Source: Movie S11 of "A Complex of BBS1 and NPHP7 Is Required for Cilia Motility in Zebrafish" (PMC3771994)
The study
The authors inject zebrafish embryos at the 1-cell stage with morpholinos that knock down zbbs1 or znphp7.2, fish versions of genes linked to the human ciliopathies Bardet-Biedl syndrome and nephronophthisis. They then examine development, the embryonic kidney and cilia.

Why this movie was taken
It is one of a set filming the nasal pit, a ciliated epithelium, in control, zbbs1 and znphp7.2 morphant embryos. This one is a living zbbs1 morphant (morpholino 0.4 mM; p53 morpholino was co-injected in all embryos), treated with PTU to suppress pigment and put in tricaine. Single panel, transmitted light, grey scale, no fluorescent marker; 63x water immersion lens. Cyan arrows, present in the first frame but not the last, mark the border of the nasal pit. Age is given as 72 hpf in the results but 55 hpf in the methods. Filmed at 250 frames per second and replayed at 30, so 250 frames would be about 1 s of real time if none were dropped. No clock or scale bar.

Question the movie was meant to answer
What do cilia in the nasal pit do in a zbbs1 morphant embryo, and where along its border?

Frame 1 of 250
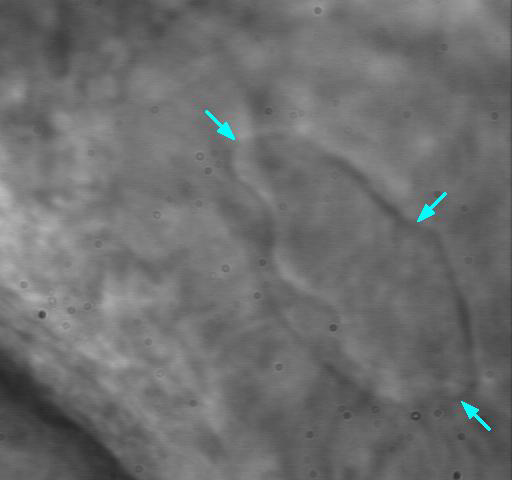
The nasal pit is a cup of olfactory epithelium open to the water. In zebrafish larvae generally, ciliated sensory neurons and microvillous neurons line its floor, while multiciliated cells, concentrated around the rim, carry motile cilia. Dynein arms slide the axonemal microtubules of these cilia to make them bend, typically at tens of beats per second, and their combined strokes draw fresh water and odorants across the receptors. BBS1 belongs to the BBSome, a coat complex that works with intraflagellar transport to move membrane proteins in and out of cilia. Knocking down zbbs1 therefore asks whether rim cells still build cilia, and whether those cilia beat normally. At 250 frames per second, a 25 Hz beat would span about ten frames, so waveform can in principle be followed.

Here the pit has formed as an elongated cavity with a continuous, gently indented border, seen as refractive edges where epithelium meets fluid, so knockdown has not prevented the pit from forming. No distinct ciliary tufts stand out along the marked border or in the lumen. That does not show that cilia are missing: unlabelled cilia have little contrast, may lie out of focus, and are best revealed by movement, which one frame cannot show.

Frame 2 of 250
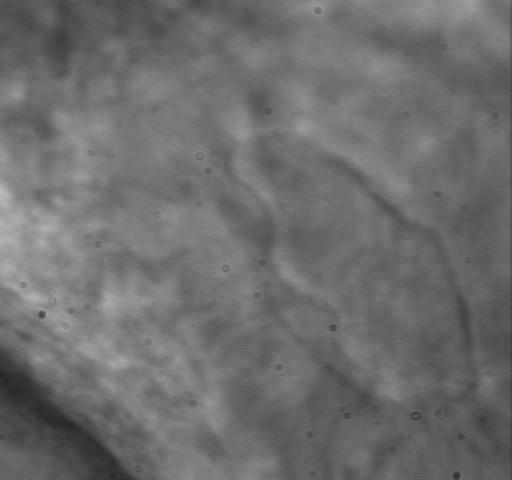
The pit epithelium holds its shape over this interval, and no ciliary stroke can be made out. The two walls and the indentation between them keep the same outline, as expected for tissue in a tricaine-treated embryo over about 4 ms, if no frames were dropped. That is only about a tenth of a 25 Hz beat cycle, so a motile cilium would have covered just part of one stroke, and two frames cannot separate slow, stalled or absent cilia from normal ones.

The border at the narrow end of the pit looks slightly darker and sharper, but an arrow overlay has just gone from there, so I would not read this as ciliary movement. If rim cells there carry beating cilia, the contrast should change again and again at the same place over the next ten or so frames. Whether zbbs1 knockdown alters beating remains open.

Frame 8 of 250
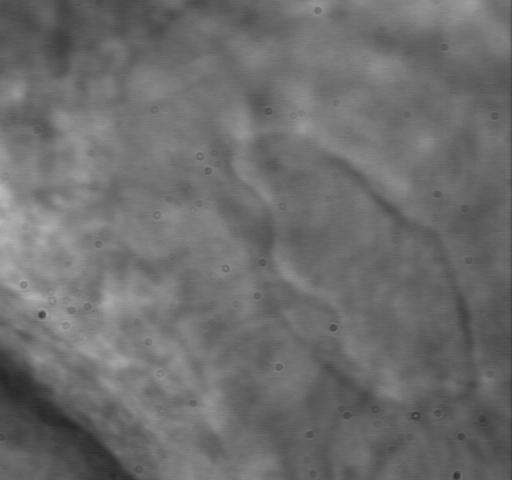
The pit's narrow end already differs from the rest of the tissue: the lumen just inside its rim changes, as cilia there would make it do, while the epithelium stays still. From the previous frame to this one the shading in that corner changes about twice as much as along the far wall, in the mid-lumen or in tissue outside the pit, where only flicker remains. The change is a shift of small light and dark patches, and no cilium can be followed from base to tip.

If no frames were dropped, these six steps cover about 24 ms, a little over half of a 25 Hz cycle. That is too short to show a rhythm, so drifting material remains possible, but noise alone would not pick out this one corner. Tricaine accounts for the quiet tissue, since it blocks the voltage-gated sodium channels behind nerve and muscle firing. It would not be expected to stop axonemal dynein directly, so it is a poor explanation for quietness elsewhere along the border. Absent, stalled and out-of-focus cilia cannot yet be told apart there.

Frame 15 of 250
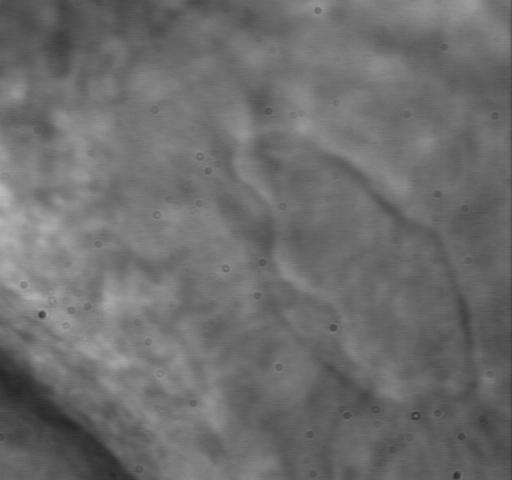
Cilia at the pit's narrow end are now probably moving, because the lumen there changes strongly beside an epithelium that does not. Pale and dark bands form across this corner, close to the indented wall, and differ clearly from one frame to the next by about frame 13. The change over this interval is about two and a half times the flicker seen in still tissue, so noise is a poor explanation. Bands that form and shift beside a fixed wall are what a poorly resolved group of cilia would give as it bends through focus; drifting material is still possible.

About 56 ms have passed since the first frame if none were dropped. The bands have not yet returned to an earlier arrangement, so either the cycle is longer than the 40 ms of a 25 Hz beat or several cilia overlap. A much fainter darkening also appears in the lumen beside the indented wall, nearer the opposite end; one change is not enough to call it ciliary. The far wall shows no detectable motion.

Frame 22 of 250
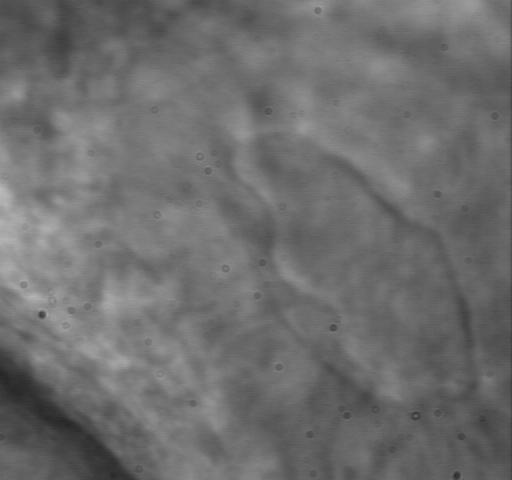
Cilia at the pit's narrow end keep moving: the bands of shading just inside the rim rearrange again while the epithelium around them holds still. Slanting streaks lie across this corner about two frames in, then the pale and dark bands shift sideways and lose their sharpness by the end. The change is again over two and a half times the flicker in still tissue, and it occupies the same corner, which fits cilia held by their basal bodies better than debris drifting past.

This means that at least some rim cells in the zbbs1 morphant have built cilia whose dynein still drives bending, unless a neighbouring tuft is pushing passive ones. The interval lasts about 28 ms if no frames were dropped, too short to establish a rhythm, and no single shaft can be followed. The faint patch beside the indented wall, nearer the opposite end, also changes slightly. The far wall shows no change beyond flicker, so detectable motion is local in this focal plane.

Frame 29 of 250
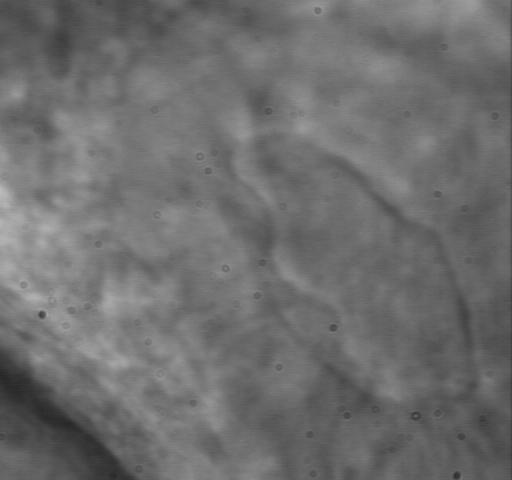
Cilia anchored at the pit's narrow end remain the best explanation for the restless lumen there. Streaks beside the indented wall give way to a short slanting band, and by the end a dark arc lies across the corner, with a paler spot on its far-wall side. The wall beside it keeps its outline throughout.

The same corner has now changed by more than twice the flicker in four successive intervals. Drifting debris would tend to move on, whereas tethered cilia would keep sweeping the same small volume, so drift looks unlikely. No shaft can be followed from base to tip.

Only about 112 ms have passed since the first frame if none were dropped, so a beat slower than 25 Hz would have completed barely one cycle, and neither a frequency nor a waveform can be given. Overlapping cilia beating out of step could also blur the rhythm. The faint patch nearer the opposite end is quiet here, and the far wall still shows no detectable motion.

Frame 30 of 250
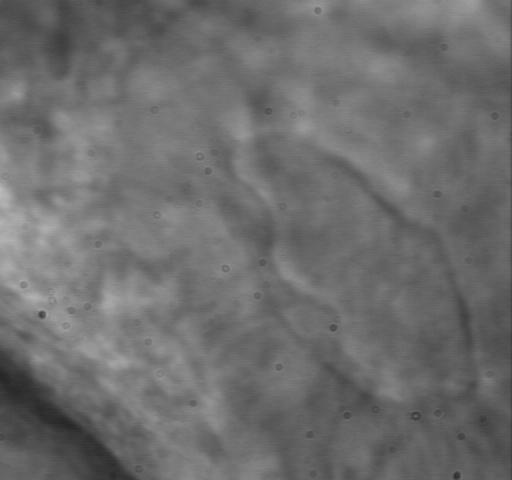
The suspected cilia at the pit's narrow end move only a little in this single step of about 4 ms if no frames were dropped, and the epithelium does not move. Shading in that corner changes by about a third more than in still tissue, as expected for cilia caught within a small part of one stroke. Both walls and the indentation keep their outline. Even a cilium beating at 25 Hz would complete only a tenth of its cycle in this time, so the small change says nothing about whether cilia in this morphant are slowed.

In the mid-lumen the faint mottling differs between the two frames no more than it does outside the pit, so I would not count it as beating or flow.

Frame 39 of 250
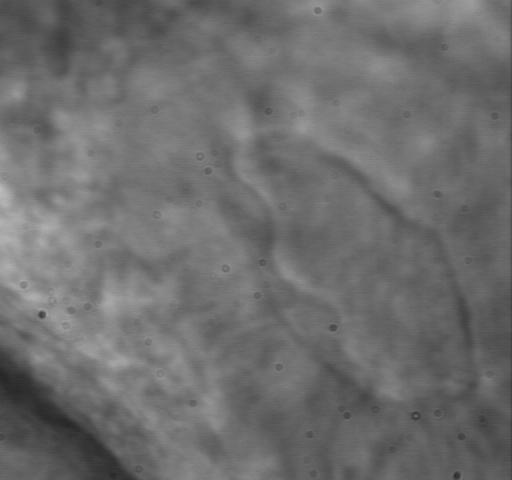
A second, smaller ciliary site probably shows itself here, beside the indented wall and nearer the pit's opposite end. From about frame 34 to 42 a thin dark streak appears there and moves sideways as a short rod, in the place where fainter changes were noted earlier. A rod of this form is what a cilium or small tuft would give as it passes through focus. It shows once in this interval, so its rhythm is unknown.

At the narrow end the cilia keep moving: pale and dark bands sweep across the corner with about twice the flicker of still tissue, while the wall beside them does not shift. The interval lasts about 36 ms if no frames were dropped, nearly one 25 Hz cycle, yet the bands do not return to their starting arrangement, which suggests a slower beat or several cilia out of phase.

The far wall, including where it curves round at the opposite end, shows no change beyond flicker once the slight trembling of the whole field is allowed for. Cilia there are absent, still or out of focus.

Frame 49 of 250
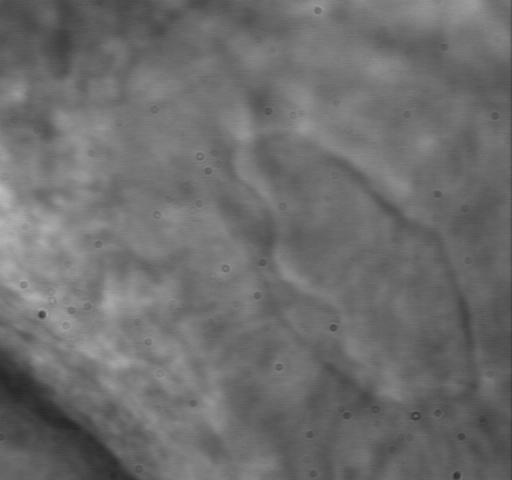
Cilia are now moving at two places on the border: the narrow end, and the small site beside the indented wall nearer the opposite end. At the small site the dark rod seen earlier fades, and from about frame 46 a flatter streak lies farther along. About 48 ms separate the two positions if no frames were dropped, so a cilium or tuft there may have swung from one side of its arc to the other; the change is about twice the flicker.

At the narrow end a slanting dark band strengthens on the far-wall side of the corner around frames 44-48, then fades, while the wall keeps its outline. This area is much the larger of the two and probably holds cilia from several cells.

Both sites therefore appear to keep dynein-driven bending in this morphant. The far wall, and its curve at the opposite end, show no motion of their own; the apparent fading of shading at that curve comes from a small shift of the whole field. A frequency still needs more cycles.

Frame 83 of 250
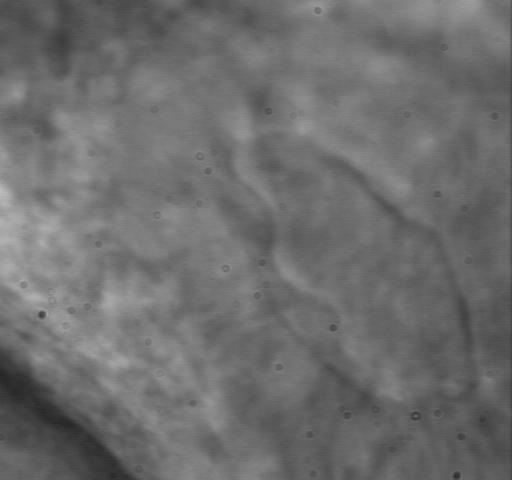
Cilia in the zbbs1-depleted pit now show a rhythm of roughly 11 beats per second if no frames were dropped. At the small site beside the indented wall, the dark rod returns to nearly the same position at about frames 59 and 82, having been there near frame 37, a repeat of 22-23 frames or about 90 ms. At the narrow end, pale bands cross the corner at about frames 51 and 74, a similar spacing. A repeat at fixed places beside still epithelium is what tethered, beating cilia give; debris or noise would not.

Most bands at the narrow end travel from the indented-wall side toward the far wall, which may be the cilia's stroke or neighbouring cilia firing in sequence. Between the clear passes the pattern is irregular, so the cilia there are not all in step.

The far wall and its curve at the opposite end stay at flicker level. Some of these cells therefore keep working axonemal dynein, while most of the border shows no detectable beat in this focal plane. In wild-type larvae the pit's cilia beat at around 20 Hz at 4 days (PMC8393663), but younger age, temperature and frame timing could all lower the figure here.

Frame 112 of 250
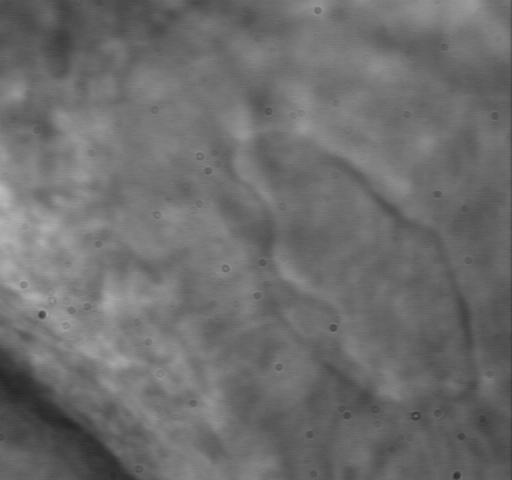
Cilia at the pit's narrow end keep beating, and the width of the disturbed area points to a group of them rather than one. Pale and dark bands repeatedly form near the indented wall and cross the corner toward the far wall; one pale band crosses much of it between about frames 88 and 104. Travel in this direction is about three times stronger than the reverse, which fits either a common stroke direction or a short wave of neighbouring cilia beating in turn.

At the small site beside the indented wall, the dark streak passes again near frame 105, about 23 frames after its previous pass, so its rhythm of about 11 Hz holds if no frames were dropped. A loose object pushed by flow would be unlikely to keep that timing in one place.

Some cells in this morphant therefore have motile axonemes, which argues against complete loss of motility. The far wall and its curve at the opposite end remain at flicker level, so motility is patchy along the border in this focal plane.

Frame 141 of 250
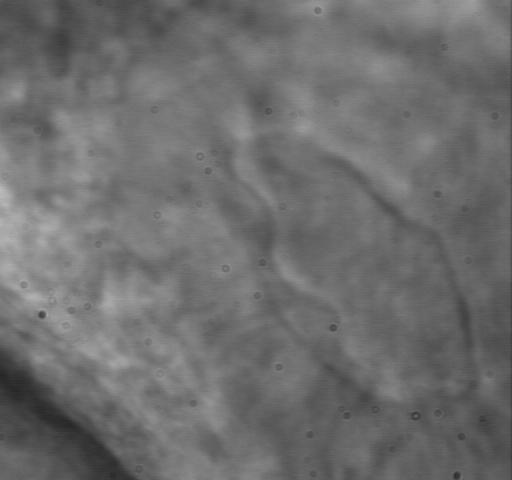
Cilia at the narrow end give some of their clearest beats here. A pale band crosses the corner from the indented-wall side toward the far wall around frame 115, and another follows around frame 135, about 80 ms later if no frames were dropped. Travel in that direction is about five times stronger than the reverse, so the cilia are acting together enough to give the motion a consistent direction, at least for these beats. Activity has now persisted for about 0.56 s, which fits continuing ATP-driven dynein bending rather than a brief twitch or passing debris.

The small site beside the indented wall stays active but fainter, perhaps because its cilium or tuft lies partly out of focus.

The far wall and its curve at the opposite end show no motion beyond flicker, though static or out-of-focus cilia could go unseen there. What the morphant has lost, if anything, therefore looks more like extent of beating than the ability to beat.

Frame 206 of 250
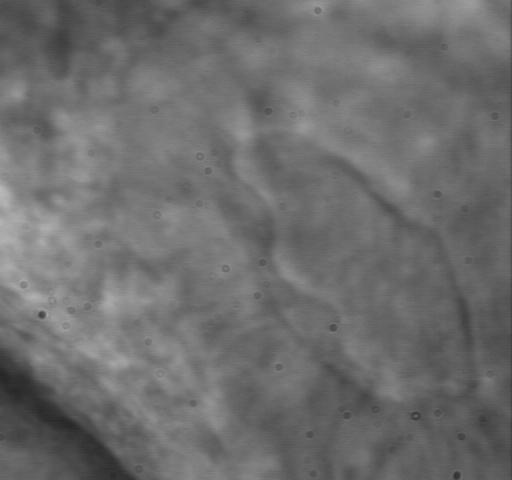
Cilia at the pit's narrow end keep beating, now for about 0.82 s if no frames were dropped, but their pattern becomes less orderly. After a pale band crosses around frame 159, the bands are shorter and fainter until about frame 200, and travel toward the far wall is less than twice as strong as the reverse. The overall amount of motion hardly falls, so the cilia have not stopped. Neighbours beating at slightly different rates would slip in and out of step in this way. In wild-type larvae, beat frequency also varies across the nasal epithelium and synchrony is only local (PMC9940908), so this need not be a defect of zbbs1 knockdown.

The small site beside the indented wall still darkens at intervals, most clearly near frames 142, 165 and 194, roughly its earlier rhythm but weaker.

The far wall and its curve at the opposite end stay at flicker level. BBS1 knockdown has therefore left axonemal dynein working in some cells, though incomplete knockdown could also explain this.

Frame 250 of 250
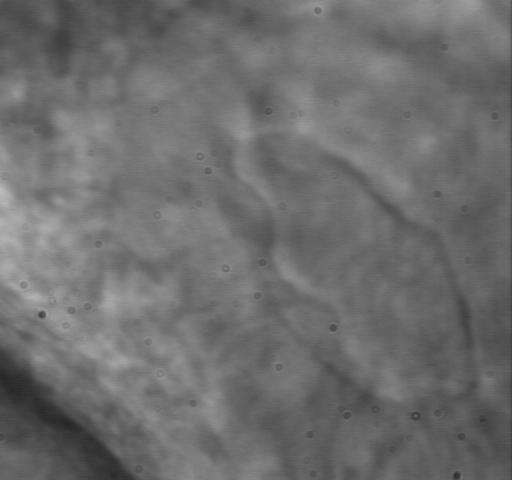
Cilia at the narrow end beat in an orderly way again and are still beating when the recording ends, about 1 s in all if no frames were dropped. Pale bands cross the corner toward the far wall around frames 211 and 229 and again at the end, every 18-21 frames or about 70-85 ms, and nearly all the travel is in that direction. The small site beside the indented wall darkens once more near frame 216 and then fades. The far wall and its curve at the opposite end never rise above flicker.

The morphant's pit therefore keeps motile cilia in one main area and one small one. The study's control pit, filmed in the same way, beats along its whole imaged border at about 14-16 Hz, so this embryo has lost detectable beating over most of the border and probably beats somewhat more slowly where it remains. Depth of focus and embryo age could contribute.

Surviving beats would fit a BBSome role mainly in ciliary membrane traffic rather than in building the beating machinery, but residual BBS1 could also explain them.

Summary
The nasal pit is a cup of olfactory epithelium. In zebrafish generally, multiciliated rim cells move water over its sensory cells by dynein-driven ciliary beating. In this zbbs1 morphant the pit formed an elongated cavity, and its epithelium kept its outline for the whole recording, about 1 s if no frames were dropped. Cilia beat throughout at the narrow end: bands of shading crossed that corner, mostly from the indented-wall side toward the far wall, repeating about every 21-22 frames, near 11 Hz. The motion was already detectable by frame 8 and continued to frame 250, with a less orderly spell around frames 160-200. A second, small site beside the indented wall, nearer the opposite end, showed a thin rod returning every 22-24 frames, clearest between frames 34 and 105. Elsewhere the border stayed at flicker level. The shading where the far wall curves round moved only with a slight trembling of the whole field, in agreement with the kymograph there.

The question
Cilia in this morphant's nasal pit keep beating, but only locally. The main area spans roughly a quarter of the outlined border, at the narrow end, and the second site covers well under a tenth. Along the far wall no beating is detectable, even though motion with about a tenth of the control's contrast would have shown. In the control movie the whole imaged border beats, at about 14-16 Hz, so the morphant shows a large loss of extent and probably a slower beat. The znphp7.2 morphant looks similar, with two separate active patches. The movie cannot separate immotile from absent or unfocused cilia, it shows one embryo, and the control lies in sharper focus.

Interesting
First, beating survives in patches. Cells there might retain more BBS1, have matured earlier, or simply lie in focus. I am confident of the patches, not of their cause. Focal series along the whole rim in control, morphant and mutant embryos, followed by acetylated tubulin staining of the same pits, would test it.

Second, the quiet border may not come from missing cilia. Fish lacking both maternal and zygotic bbs1 have normal numbers and shapes of nasal pit cilia at 3 days (PMC8917222), so the defect could lie in motility, or the morpholino could have other effects. In Paramecium, depleting BBS proteins alters beating patterns through ciliary channels (PMC3556005). Filming the mutant's pit and rescuing the morphant with zbbs1 mRNA would help decide. My confidence in any one cause is low.

Third, the surviving cilia slip in and out of order. Wild-type nasal cilia also synchronise only locally (PMC9940908), so this may be normal, or too few beating neighbours may weaken coupling. Confidence is low. Longer recordings with frequency and phase maps would resolve it, and tracer beads would show whether the patches still drive flow.

